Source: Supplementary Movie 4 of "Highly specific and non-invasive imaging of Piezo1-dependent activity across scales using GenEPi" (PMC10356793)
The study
The authors build GenEPi, a fluorescent reporter made by fusing a low-affinity green calcium indicator (a GCaMP6s variant) to the C-terminus of the human Piezo1 mechanosensitive ion channel. It is designed to brighten when calcium enters through the channel. They test it in cultured cells, cardiac microtissues and zebrafish.

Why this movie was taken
It is part of the test in a whole animal. It shows the heart region of a living Tg(hsp70:GenEPi) zebrafish embryo at 3 days post-fertilization, heat-shocked to switch on the reporter; no drug treatment is stated. Single panel, one channel, shown in false colour (dark purple low, orange to yellow high signal). Labels in the opening frame mark the ventricle, the atrium and the atrioventricular canal (AVC); other bright areas are unlabelled. The tissue can move, so local brightness may also change through motion or focus. Scale bar 100 µm. No clock is printed; the frame interval and exact microscope for this movie are unclear.

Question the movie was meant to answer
Does GenEPi fluorescence change in the heart region during the beating cycle, and if so where and when?

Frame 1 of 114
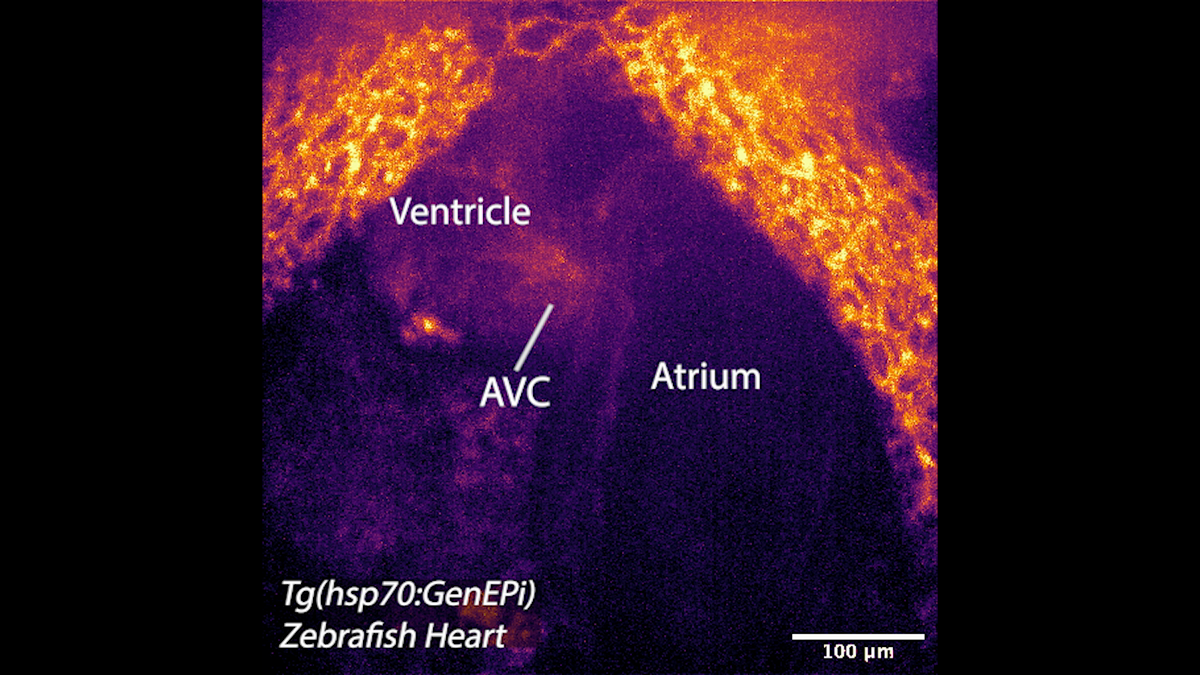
The zebrafish heart at 3 days is a two-chambered pump: the atrium fills with venous blood and pushes it through the narrow atrioventricular canal (AVC) into the ventricle, which ejects it to the body. Muscle drives each beat, while the endocardium lining the chambers is stretched and sheared by the blood. From other work, forces are especially strong at the AVC, where flow speeds up and can reverse, and such cues guide endocardial cells to build valves; Piezo1 is one of the channels implicated in cardiac valve formation. GenEPi places a low-affinity calcium sensor at the channel's inner end, so it should brighten mainly when calcium enters through Piezo1. The experiment asks whether that happens in step with the beat.

At this moment the AVC carries a diffuse, moderate GenEPi signal that extends toward the ventricle, while the atrium is nearly dark apart from faint lines, probably its wall. Heat shock drives expression broadly, so the cells flanking the heart, probably body-wall or skin epithelium, outline a bright network; this may reflect abundant reporter rather than active channels. A small bright cluster at the ventricle's edge is unidentified. One frame cannot separate calcium from expression level or focus, nor fix the phase of the beat.

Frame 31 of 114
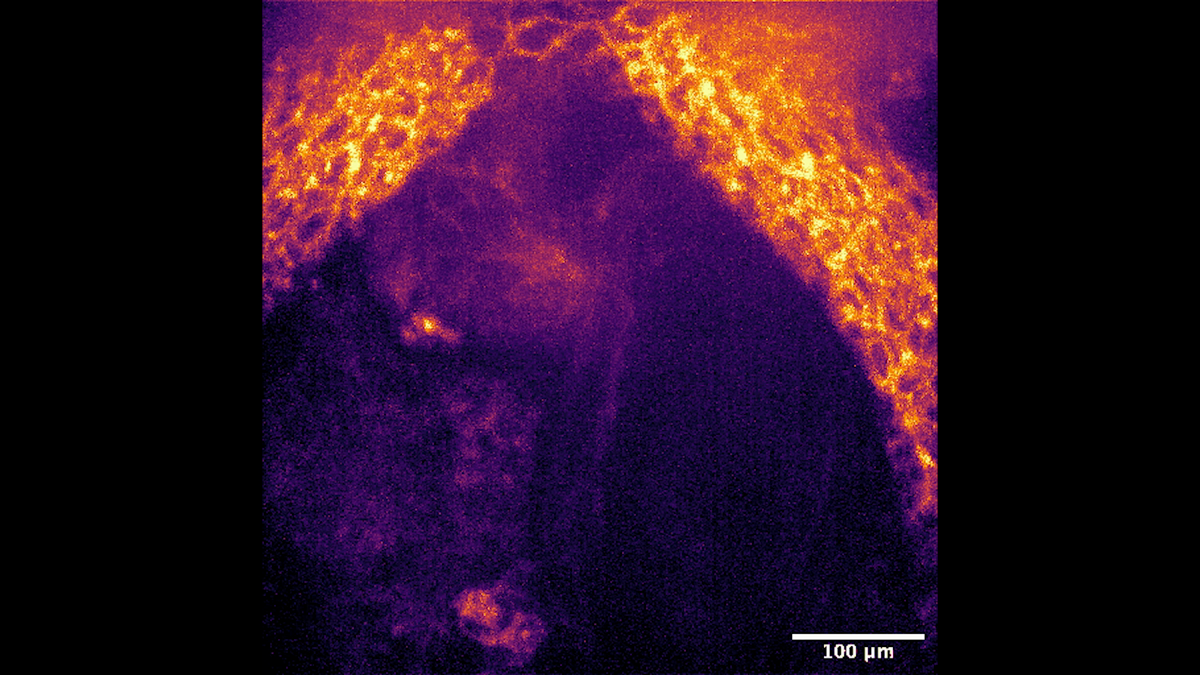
The heart shows no beat over this interval: the ventricular and atrial walls, the AVC and the flanking cells all keep their positions and GenEPi signal, down to the fine grain. A 3-day zebrafish heart normally beats about two to three times per second, and even an arrested heart would be imaged with fresh noise in each frame, so this is most likely one image held under the opening labels. It therefore says nothing about whether Piezo1-linked calcium entry is steady or absent, and serves only as a baseline at an unknown phase of the cycle.

With the labels gone, the ventricle shows faint strands of GenEPi signal running toward the AVC, probably folds of its wall or endocardial lining. A bright cluster of rounded, cell-like bodies well away from the chambers was there before, hidden by the lettering, so its appearance is not a calcium response.

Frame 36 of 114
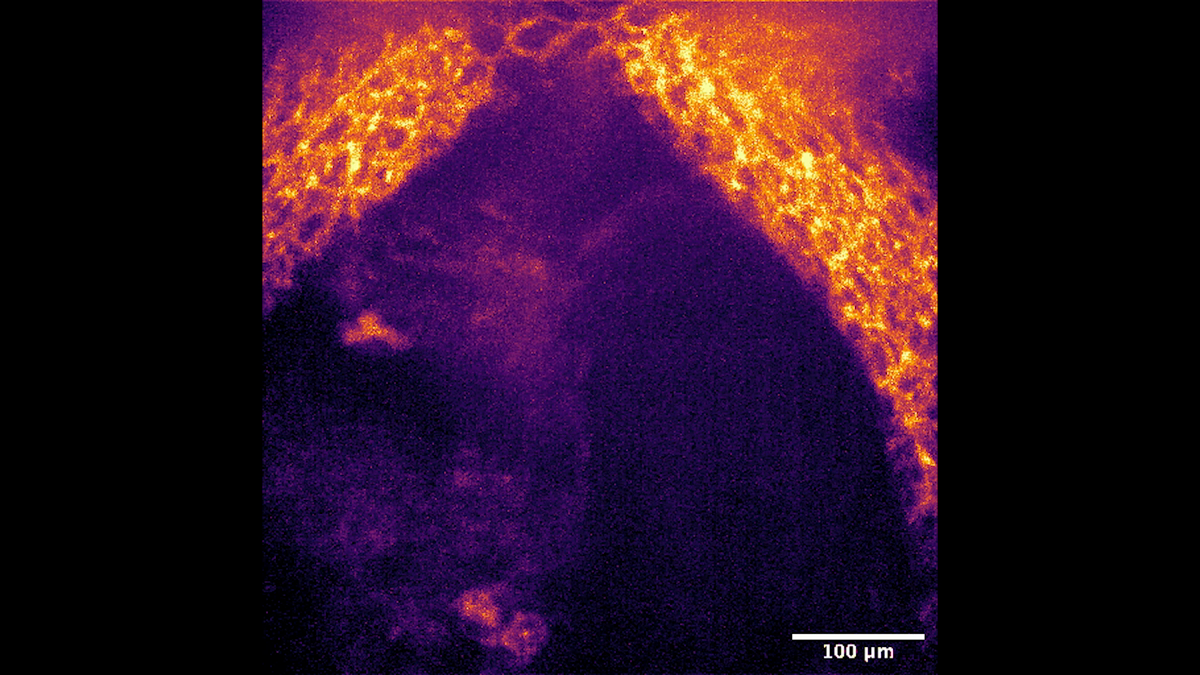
The ventricle is probably in late contraction and pulling on the canal: it stays compact with no open lumen, while the AVC shifts about 20 µm toward it and the adjacent atrial wall follows, leaving the atrium wide and dark. This movement supports the view that the opening was a held image. The bright cluster on the ventricle's edge swings about 40 µm away from the AVC, slowly and then faster, and the strands stretch out from the canal. The chamber therefore also lengthens along this axis, so early relaxation toward the end cannot be excluded.

GenEPi signal at the AVC fades by about a fifth and spreads as its tissue moves, while the flanking cells stay within a few percent, ruling out a general loss of illumination or bleaching. Piezo1-linked calcium entry may be falling as load on the canal eases. However, the moving cluster dims by a similar fraction in the last step alone, so tissue spreading or leaving the focal plane could explain much of the fall.

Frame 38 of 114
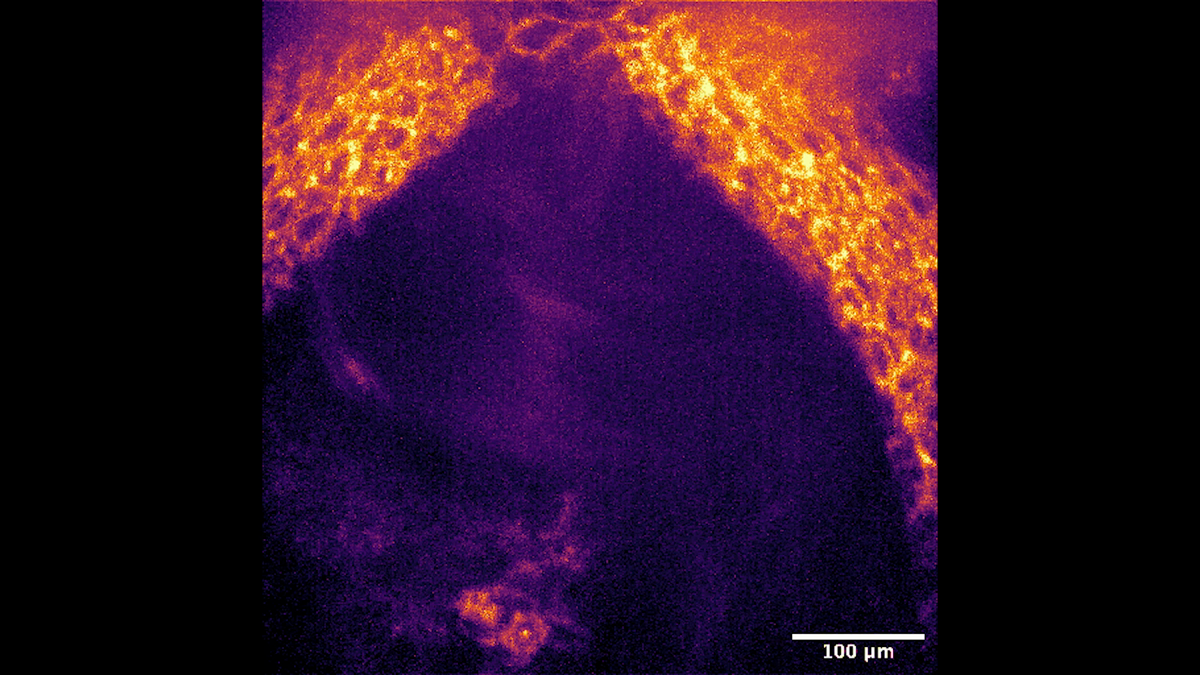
The ventricle now relaxes and begins to fill. Its strands of GenEPi signal disappear and a dark, rounded lumen opens in the last step, bounded by a thin, smooth wall. The bright cluster at its edge first dims and moves outward by some 20 µm, then is no longer recognisable; a thin sliver with one brighter spot lies along the wall instead, and it may be a separate piece of wall rather than the cluster drawn out. The nearby arc of atrial wall holds its place, then vanishes, and faint lines appear deeper in the atrial territory. The atrium is probably starting to contract and drive blood through the AVC, though its outline is too weak to be sure.

The AVC reverses direction: it creeps on toward the ventricle for one step, then swings about 30 µm toward the atrium as an oblique streak. Its GenEPi signal falls by a further quarter or so. Piezo1-linked calcium entry may be low in this phase, but the body of the ventricle darkens by about 40% at the same time, so thinning of stretched tissue or loss of focus remains a strong alternative. The flanking cells stay steady.

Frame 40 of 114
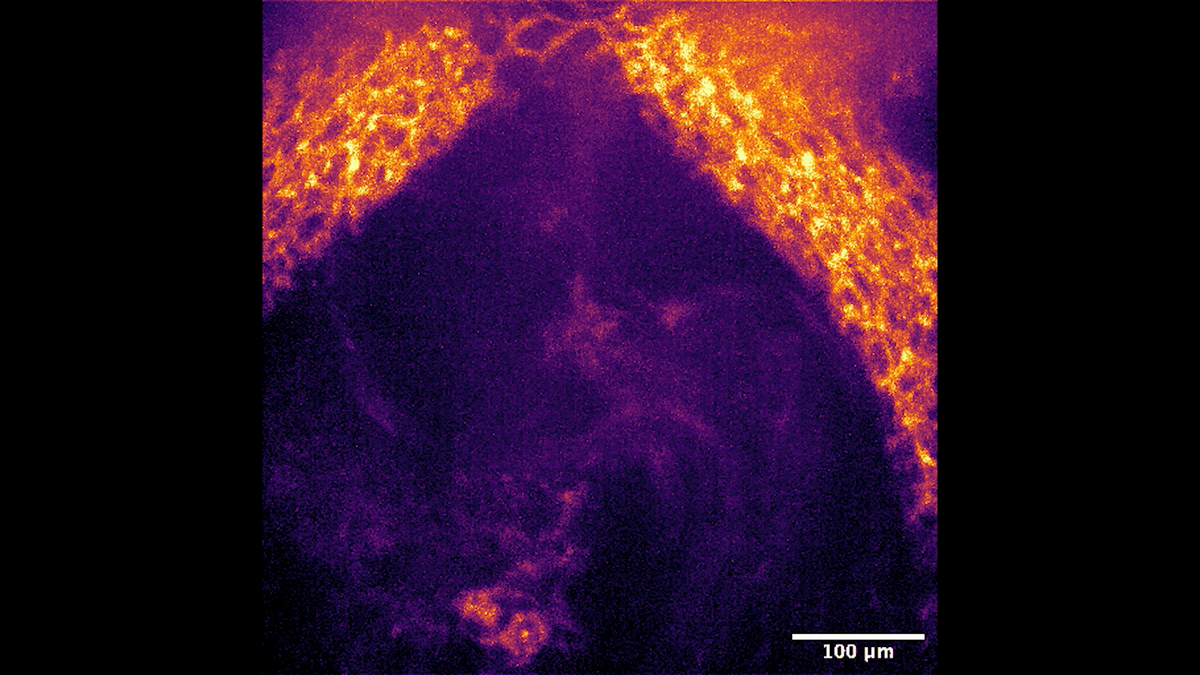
The atrium is contracting and probably drives most of the filling now, which supports the earlier suggestion. Curved, faint bands of atrial wall gather close to the AVC where there was almost no structure, as expected if the chamber shortens and its wall folds inward. In zebrafish, ventricular filling depends largely on atrial contraction (PMC8771564). The ventricle stays open; the sliver along its outer wall slides some 35 µm along the border and dims, while the wall itself edges inward by about 10 µm. The chamber is thus lengthened mainly by the AVC, which is drawn about 30 µm toward the atrium, nearly all in the first step.

GenEPi signal at the AVC partly recovers, by about a fifth: first two compact patches flank a darker gap, then the larger one spreads into a branched body. The smaller patch sits on a faint line that runs on into the atrial wall, so it may be the atrial shoulder of the canal rather than tissue facing the larger patch across it. The signal therefore does not simply fall as the ventricle fills. Fast inflow through the canal could be opening Piezo1, but the tissue has changed shape and position, so its entry into the focal plane explains the rise equally well. The flanking cells remain steady.

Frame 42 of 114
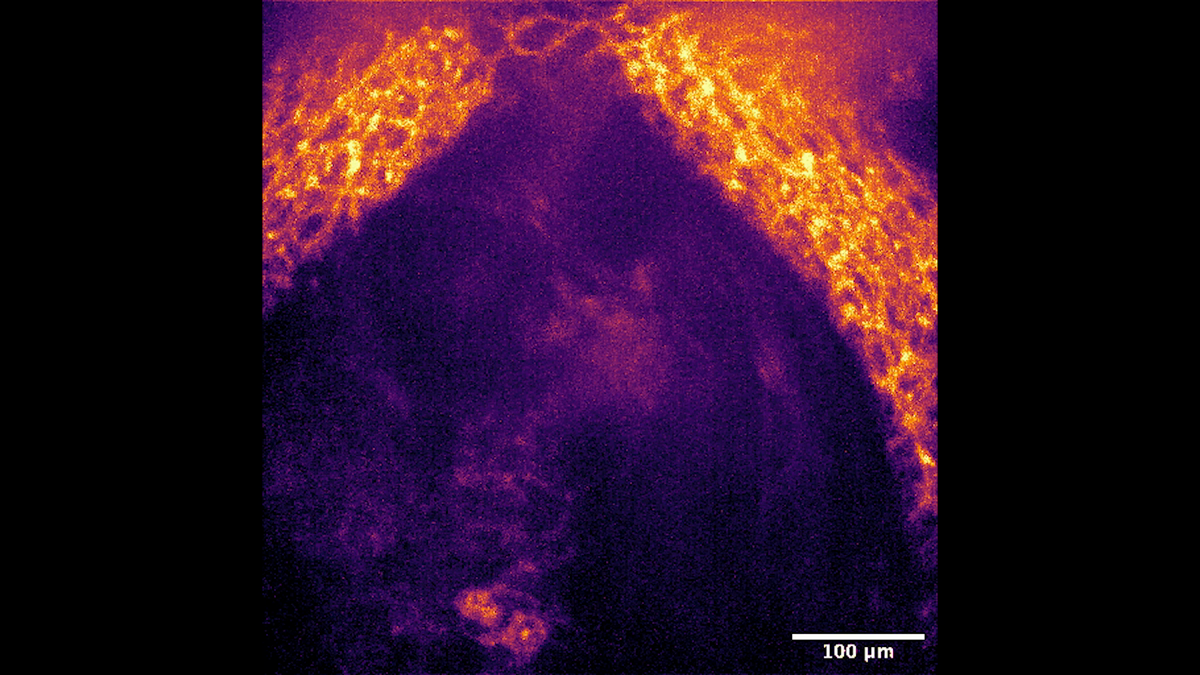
The atrium is probably completing its contraction. Its curved wall bands draw in and merge into a broad, diffuse GenEPi signal on the atrial side of the AVC, and a spindle-shaped piece, probably of its outer wall, moves inward by some 40 µm. The AVC itself deforms: the smaller compact patch swings about 35 µm with the atrial wall and comes closer to the larger one, so the gap between them narrows. This may reflect the junction shortening, and perhaps the canal closing. The sliver along the ventricle's outer wall shifts roughly 20 µm back toward the AVC while fading, so filling has probably ended; contraction is not yet clear.

GenEPi signal near the AVC thus keeps rising, by a further 15% or so, first at the junction and then over a patch at least 60 µm wide. Piezo1-linked calcium entry could contribute, as flow and wall strain are expected to be high here. But the new signal is smooth, without cell outlines, and appears where wall bands converge, so bunched, partly out-of-focus tissue could produce it too. The flanking cells and the rounded bodies stay steady, but a speckled tissue outside the chambers also brightens, by about a quarter, so the rise is not confined to the heart and displacement or focus must contribute elsewhere.

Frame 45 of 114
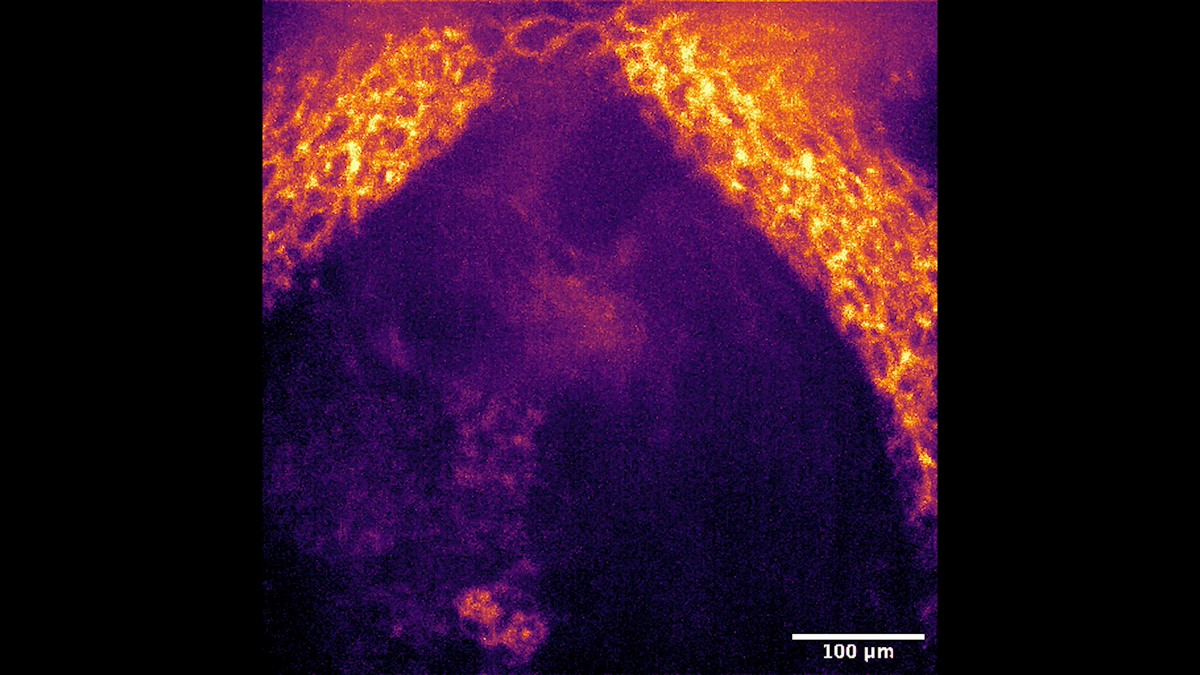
The heart is probably handing over from atrial to ventricular contraction. The AVC, which atrial shortening had drawn toward the atrium, swings back toward the ventricle by about 20–25 µm, faster in the last step. The sliver along the ventricle's outer wall moves inward by nearly 40 µm, becoming more compact and brighter, as expected if stretched wall starts to shorten. The dark lumen grows hazier but remains, so little blood may have been ejected yet. The spindle of atrial wall edges inward and then disappears, so atrial relaxation is not yet shown.

GenEPi signal at the AVC not only persists through this turn but rises by about another tenth: the broad patch gathers into an oblique body that moves with the canal. Its movement links it to AVC tissue rather than to a fixed background glow. Rising ventricular pressure could load the canal and keep Piezo1 open, but bunched tissue would also brighten, and the wall sliver's recovery shows how strongly shortening or refocusing can alter signal. Frame 44 repeats frame 43, so the pause between them is not physiological.

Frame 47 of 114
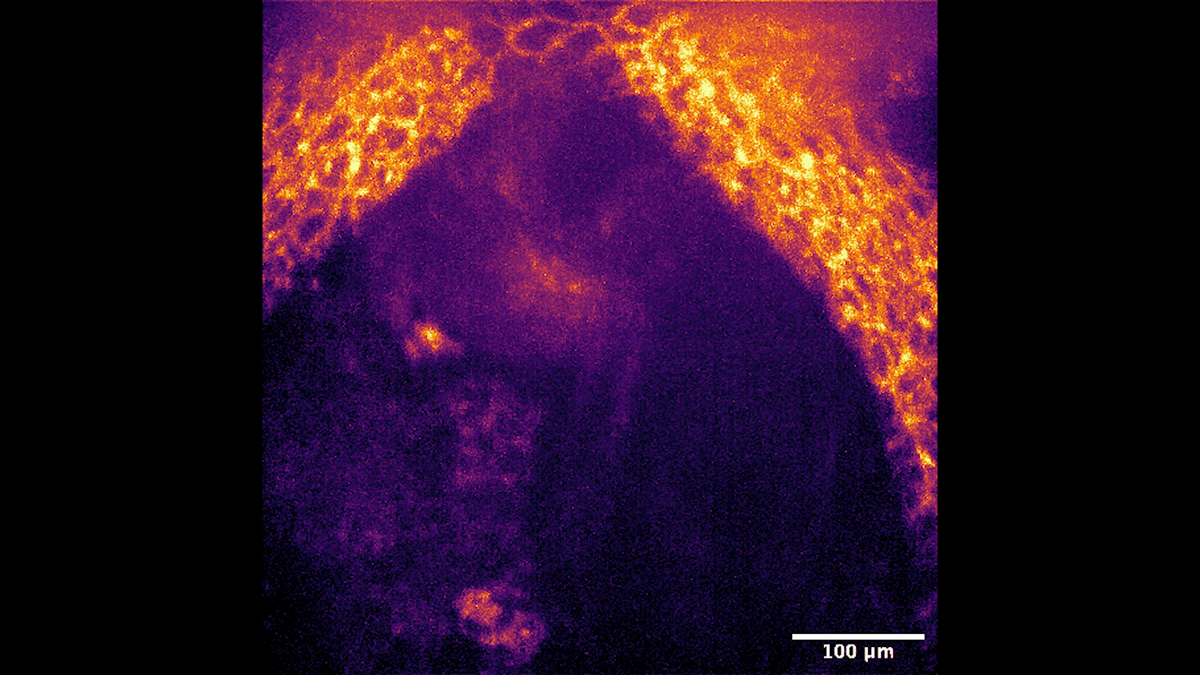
The ventricle is now contracting, which the earlier turn only hinted at. Its dark lumen gives way to diffuse signal within one step, and a compact, bright cluster appears at its edge, as before filling. The AVC keeps moving toward the ventricle by roughly 25–40 µm at a steady pace, and a faint line, probably atrial wall, shifts the same way and becomes clearer. Ventricular shortening probably pulls on the canal and stretches the atrium, helping it refill.

GenEPi signal at the AVC draws into a tighter oblique streak with a clearly brighter core, up about 15% across the brightest tissue, and reaches its highest level so far in the beat. High systolic load on a closing canal could sustain or raise Piezo1-linked calcium entry, but compaction would also concentrate reporter. The edge cluster appears complete in a single step, then moves about 20 µm toward the ventricle with little change in brightness. The faint wall sliver persists beside it as a separate structure. A calcium rise in the cluster's cells is possible, but such sudden appearance beside a steady neighbour favours their return to focus. The flanking cells stay steady.

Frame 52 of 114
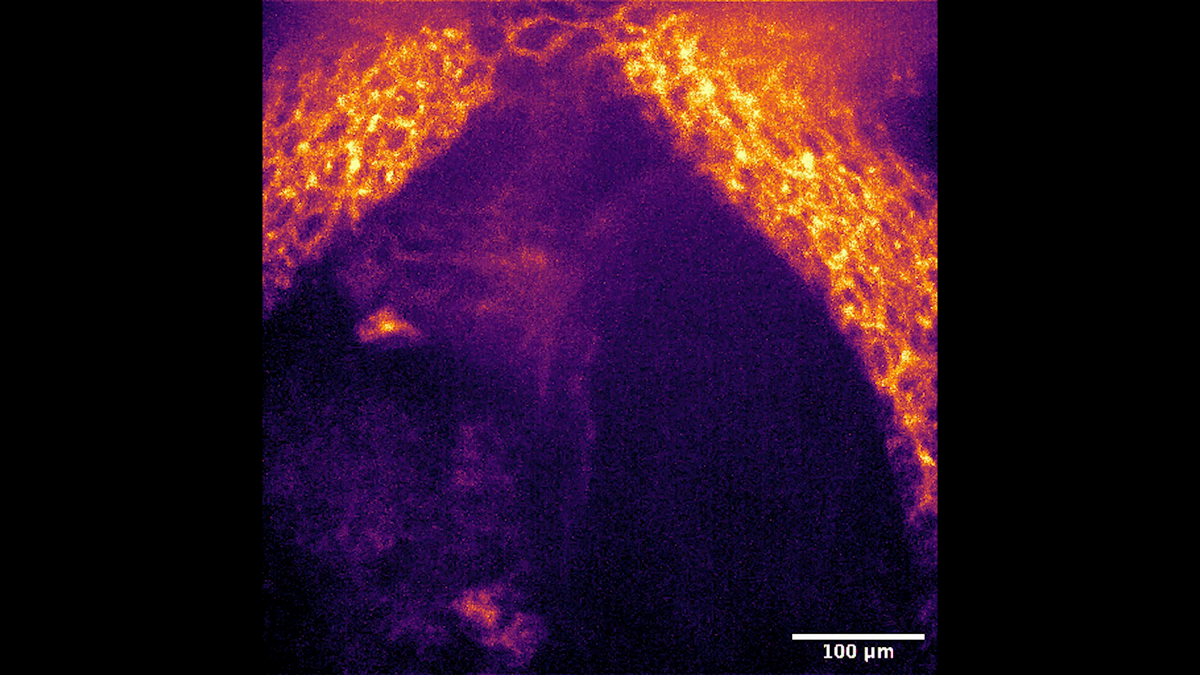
The ventricle completes its contraction, but from frame 48 the movie is replaying images already shown after the opening, identical down to the fine grain; frame 52 shows the same moment as frame 35. The join is smooth, with the AVC's step across it no larger than its neighbours, so the recording probably holds one whole beat of 16 distinct images shown as a loop. Its end runs naturally into the opening scene, which places that scene in ventricular contraction.

Within that one beat the ventricle shows no open lumen, and strands of GenEPi signal run from the AVC toward its outer wall. The AVC travels a further 25–30 µm toward the ventricle, and the atrial wall becomes a longer line with a fainter parallel one, consistent with the atrium being stretched and refilled. The edge cluster moves about 35 µm, fastest in the last step, and flattens.

GenEPi signal at the AVC fans out and dims by about 15% from its peak, while the edge cluster stays bright. Piezo1-linked calcium entry could be falling as load on the canal eases, but spreading tissue would dilute the signal too. A speckled tissue outside the chambers also fades, so displacement or focus remains plausible.

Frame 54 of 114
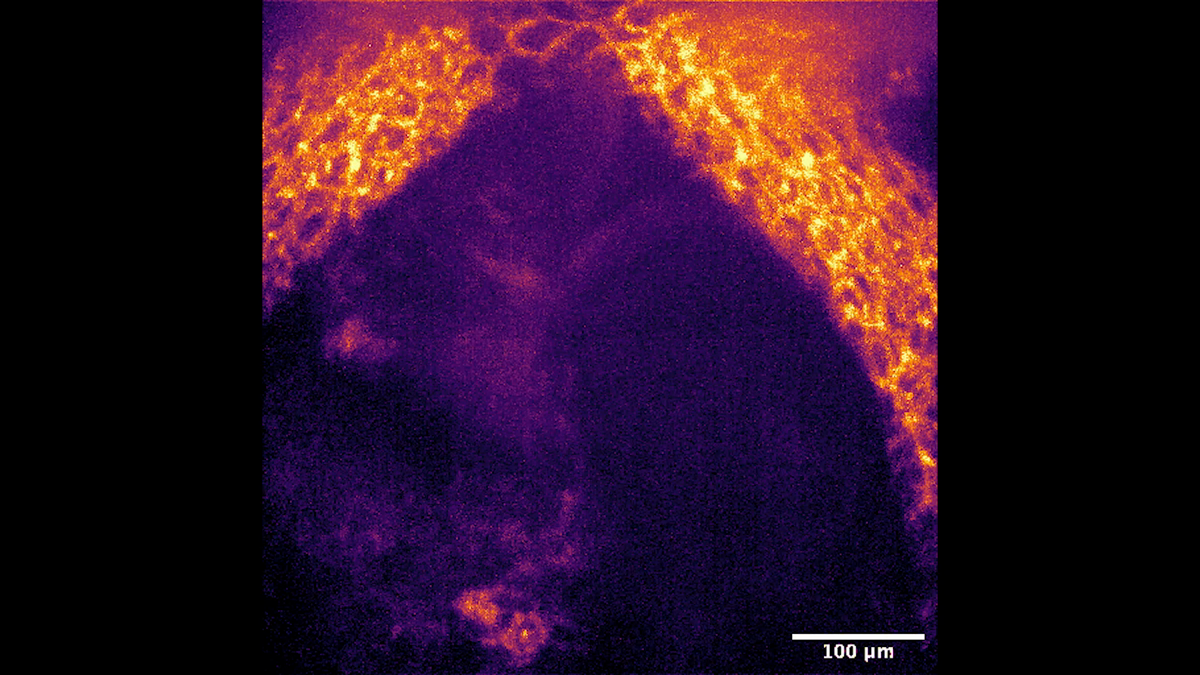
The ventricle passes from the end of contraction into relaxation. These frames are the same recorded images as 35 to 37, so they add no second beat, but they show the turn clearly. Strands of GenEPi signal hold through the first step, then give way to smooth haze, while the edge cluster slides outward by 25–30 µm. No dark lumen has opened yet. The AVC moves about 15 µm, mostly in the last step and still toward the ventricle, and the atrial wall line beside it breaks up.

The AVC shrinks from a fan to a dim, oblique streak and its GenEPi signal falls by about a fifth. Piezo1-linked calcium entry may drop as systolic load is released. However, the edge cluster dims sharply as it moves and the body of the ventricle loses signal too, so tissue thinning or leaving focus could explain all three. One rounded body outside the chambers brightens and resolves into a ring as speckled tissue beside it shifts, showing that focus changes reach beyond the heart. The flanking cells stay steady.

